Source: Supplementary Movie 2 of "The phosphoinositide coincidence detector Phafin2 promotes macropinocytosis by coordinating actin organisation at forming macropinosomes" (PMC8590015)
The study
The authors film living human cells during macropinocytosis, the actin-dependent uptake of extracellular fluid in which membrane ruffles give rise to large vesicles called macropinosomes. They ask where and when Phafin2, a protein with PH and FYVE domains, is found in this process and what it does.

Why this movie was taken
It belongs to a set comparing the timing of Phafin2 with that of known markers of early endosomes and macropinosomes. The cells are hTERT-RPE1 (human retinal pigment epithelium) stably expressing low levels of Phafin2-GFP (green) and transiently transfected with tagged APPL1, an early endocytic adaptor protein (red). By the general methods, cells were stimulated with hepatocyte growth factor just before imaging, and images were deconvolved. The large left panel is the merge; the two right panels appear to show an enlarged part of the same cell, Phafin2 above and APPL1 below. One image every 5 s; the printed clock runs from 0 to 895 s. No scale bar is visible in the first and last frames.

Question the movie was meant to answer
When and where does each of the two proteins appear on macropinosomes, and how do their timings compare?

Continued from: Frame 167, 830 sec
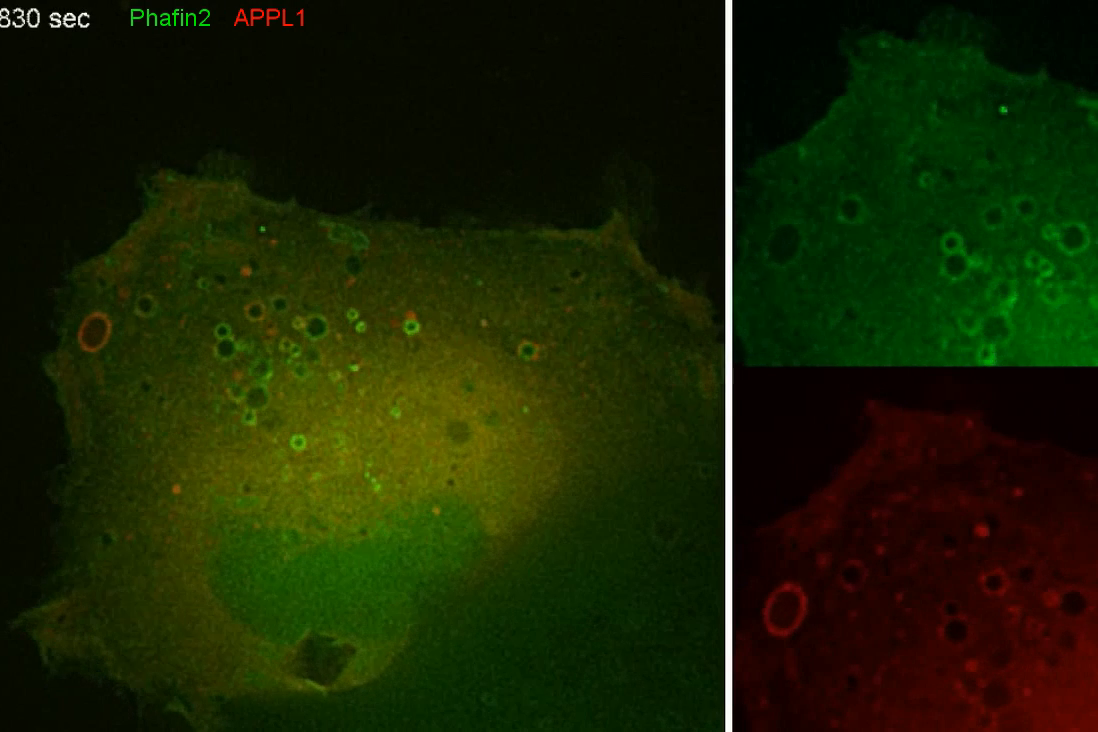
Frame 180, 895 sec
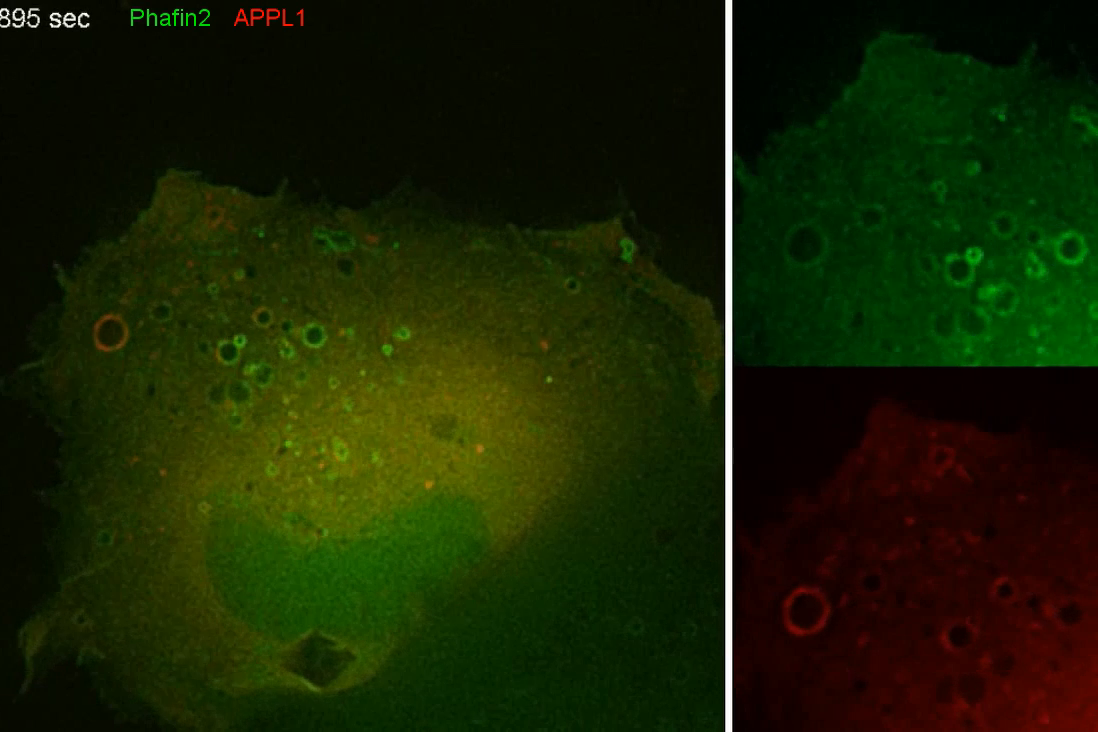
The cell is still starting new uptake as the movie ends, while its newest lateral macropinosome stays in its APPL1 phase. That vesicle moves slightly inward and rounds from an oval, as expected if a closed vesicle escapes cortical forces. It keeps a strong APPL1 ring and only faint Phafin2, so the second Phafin2 phase has not clearly begun.

At the front margin, the irregular Phafin2 compartment brightens by 840–850 s, then dims somewhat but remains lobed and APPL1-poor at 895 s. At the opposite front corner, Phafin2 marks a short strand from 845–850 s and, from 870 s, a separate looped structure beside it that becomes compact. These are probably forming, recently closed or collapsing macropinosomes. Under the front-corner ruffle, a small APPL1 ring appears at 835–840 s and persists. It lies where Phafin2 ringed a compartment until about 795 s, which fits the usual order, although the lumen cannot be followed in between.

Maturation remains vesicle-specific: the front-group macropinosome keeps both coats, and deeper vesicles differ in Phafin2. The vesicle coated by APPL1 around 695 s now has only weak rings of both.

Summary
After HGF stimulation this cell keeps folding its margin into ruffles that trap fluid in macropinosomes, which then exchange coat proteins as they mature. At 0 s vesicles of mixed coats, probably of different ages, lie inside the margin; by 75 s two have fused and several have shifted from APPL1 toward Phafin2. One new macropinosome shows the fullest sequence: Phafin2 at 110–130 s, almost none at 135 s, strong APPL1 by 150–165 s, Phafin2 again by 265 s, then loss by 580 s. A lateral vesicle repeats the order more slowly (Phafin2 260–295 s, APPL1 320–370 s, a weak Phafin2 ring by 600 s). A small neighbour probably does the same (370–395 s, from about 430 s, 580–600 s), and others begin it at 525 s and 765 s. Not every compartment succeeds: at 305–315 s and 420–430 s Phafin2-marked membranes flatten into strands. The early pulse probably reflects a brief lipid cue around closure, the later coat PI3P binding its FYVE domain. Neighbours change independently, and uptake continues to the end.

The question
Phafin2 appears twice, with APPL1 in between. It briefly marks new compartments near the ruffling margin, typically for about 20–40 s. APPL1 coats the same vesicles roughly 10–35 s after Phafin2 has left, perhaps a minute in one case, and Phafin2 returns as APPL1 declines, overlapping for a variable time, sometimes minutes. The movie answers the order clearly: 110–265 s and 260–600 s show full sequences, and 525–600 s and 765–895 s repeat the first two steps. It answers precise timing only partly. Closure is not marked, the early coat varies, tracking through folds is uncertain, this is one cell, APPL1 fluorescence fades by almost half overall, and transfected APPL1 might alter the timing. The lipid cues are not shown; in other work the early phase needs PI3P and PI4P together and lasts about 40 s, and the second lasts minutes [PMC10178739].

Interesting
1. The lateral macropinosome at 300 s, and the front-margin one at 565–590 s, had neither coat clearly, so APPL1 probably does not displace Phafin2; the first cue may simply end. Fairly sure. Test: image lipid probes and a closure marker, such as a pH-sensitive extracellular dye, with Phafin2, and deplete APPL1; the first loss should persist.

2. Phafin2 strands can be collapsed compartments. A closed loop became a strand between 305 and 315 s, and a large lumen vanished at 420–430 s just as Phafin2 lit branched membranes in its place, which were gone by 540 s without a clear APPL1-coated descendant. A knockout movie of the same study shows a vesicle collapsing through a tubule. Fairly sure of collapse, unsure whether these were sealed. Test: fast volumetric imaging with membrane, actin and fluid markers.

3. Second-phase Phafin2 leaves individual vesicles while the lumen and neighbouring coats persist (180–200 s, 560–580 s), suggesting that each vesicle times its own PI3P turnover. Fairly sure of the loss, unsure of the cause. Test: co-image a PI3P probe with Rab7, and inhibit PIKfyve or deplete myotubularin phosphatases; delayed loss would support lipid turnover.

